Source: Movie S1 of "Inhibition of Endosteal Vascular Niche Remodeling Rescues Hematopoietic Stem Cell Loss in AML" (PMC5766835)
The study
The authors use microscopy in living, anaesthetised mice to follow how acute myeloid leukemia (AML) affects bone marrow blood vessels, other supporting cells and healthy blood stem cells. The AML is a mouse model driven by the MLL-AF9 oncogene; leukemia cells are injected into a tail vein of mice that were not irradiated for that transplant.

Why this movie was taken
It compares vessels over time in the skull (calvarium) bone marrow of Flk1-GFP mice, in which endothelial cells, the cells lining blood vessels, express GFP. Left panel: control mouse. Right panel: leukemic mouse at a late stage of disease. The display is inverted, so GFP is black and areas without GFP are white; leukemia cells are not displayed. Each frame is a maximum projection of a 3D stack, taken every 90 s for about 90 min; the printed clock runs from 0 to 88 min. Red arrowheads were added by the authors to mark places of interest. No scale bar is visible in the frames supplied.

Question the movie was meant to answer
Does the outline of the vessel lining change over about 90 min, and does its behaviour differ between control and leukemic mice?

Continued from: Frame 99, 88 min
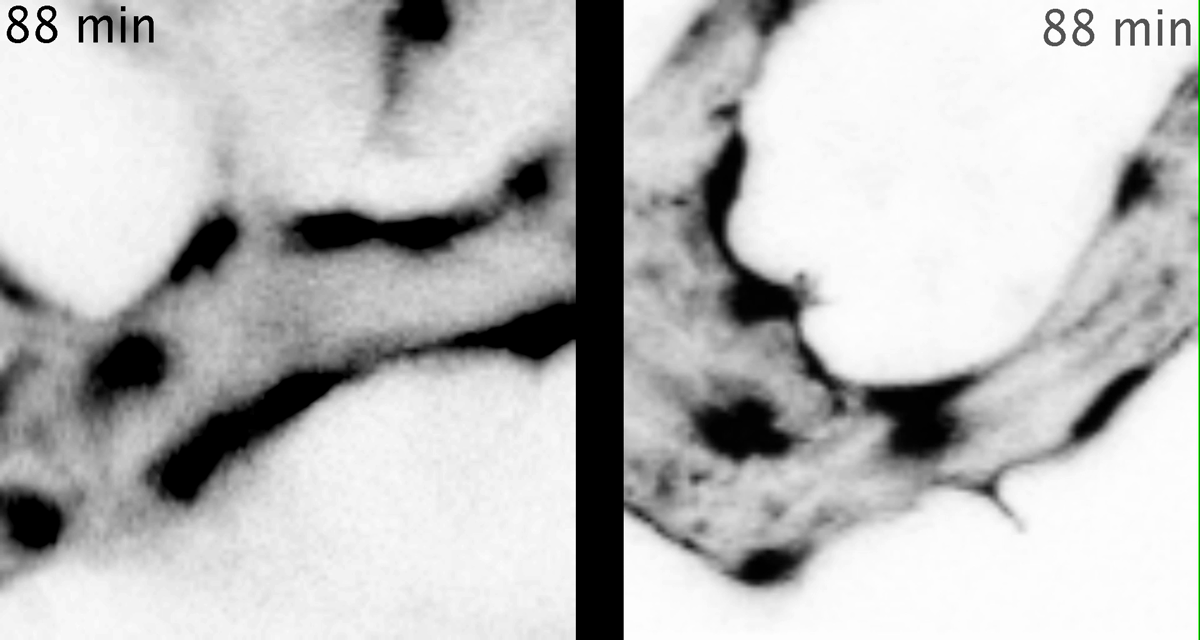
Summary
Thin endothelial cells line marrow sinusoids and separate blood from surrounding tissue. In the leukemic mouse, this lining repeatedly extends and withdraws processes into the tissue, probably by cycles of actin assembly and disassembly. On the inner wall, a forked process loses a prong by 4 min, a rounded lobe appears and disappears between about 6 and 16 min, and the long prong draws back into a dense knob by 22-24 min. From this knob a slender process regrows to full length by 36 min and is withdrawn by 58 min; a second fine process beside it comes and goes from about 50 min. On the outer wall, a pale flap enlarges by 16 min, collapses by 28 min, spreads again by 39 min and alternates with strands until it is lost by 69 min. Farther along, a projection spreads, contracts and withdraws to the wall by 51 min, gives way to a star-shaped tuft at 57-61 min, and then to one long process from 66 min. Larger changes accompany this: a thick cell body rounds up and re-lengthens in the first 30 min, and from about 50 min the outer wall at the bend bows outward while a thick cell body slides into the bulge, which lasts to the end. The control lining extends no comparable processes and shows no comparable lasting bulge; its cells change outline mainly as the imaged depth drifts.

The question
In these fields, the leukemic lining changes its outline over 90 min and the control lining does not do so comparably. Frames at 0, 10, 39, 61 and 88 min show leukemic protrusions appearing, changing shape and withdrawing beside a largely smooth control border, and frames from 51 to 88 min show the leukemic wall itself displaced. The movie answers clearly for these two vessels but only partly for control versus leukemic mice. It shows one field from each, without replicates. The control looks less sharp and drifts in depth, enough for a side stub to vanish and new cells to appear, so very fine processes could be missed, though lobes and long prongs should be visible. It does not show that AML causes the activity, or what the activity does to blood flow, leakage or vessel survival.

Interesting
1. Protrusions recur at a few sites. The inner-wall site is active at 0, 39 and 88 min, and one outer-wall region from about 25 min onward. Adhesions or actin nucleators may persist there, or a neighbouring cell may supply a local cue. On the inner wall a dense knob remains between two extensions and grows denser as the second withdraws, so stored cytoplasm may also help. Recurrence is fairly certain; the cause is a guess. Image F-actin and VEGFR2 with leukemia cells displayed, then block VEGFR2 or Arp2/3.

2. The leukemic endothelium alternates sheets and fingers. One outer-wall site shows flaps at 10 and 39 min, strands at 51-54 min, a flap again at 55-58 min and forked strands at 60 min. Actin may switch between branched and bundled networks. I am moderately confident, because projections and focus can mimic this. Faster volumetric imaging of an endothelial actin reporter would test it.

3. The outer wall is displaced more slowly than its protrusions cycle. From about 50 min it bows outward by more than the thickness of a cell body, while a thick cell body slides along it. The protrusions do not obviously pull it out: the flap and the star-shaped tuft lie to one side of the bulge, where the wall moves slightly inward. Lumen pressure on a thinned lining, endothelial migration or movement of undisplayed neighbouring cells could each do this. That the outline moves is fairly certain; the cause is a guess, and a tilt in depth could contribute. Image junctions, blood flow and leukemia cells together with the endothelium, and check the bulge in the full 3D stack.

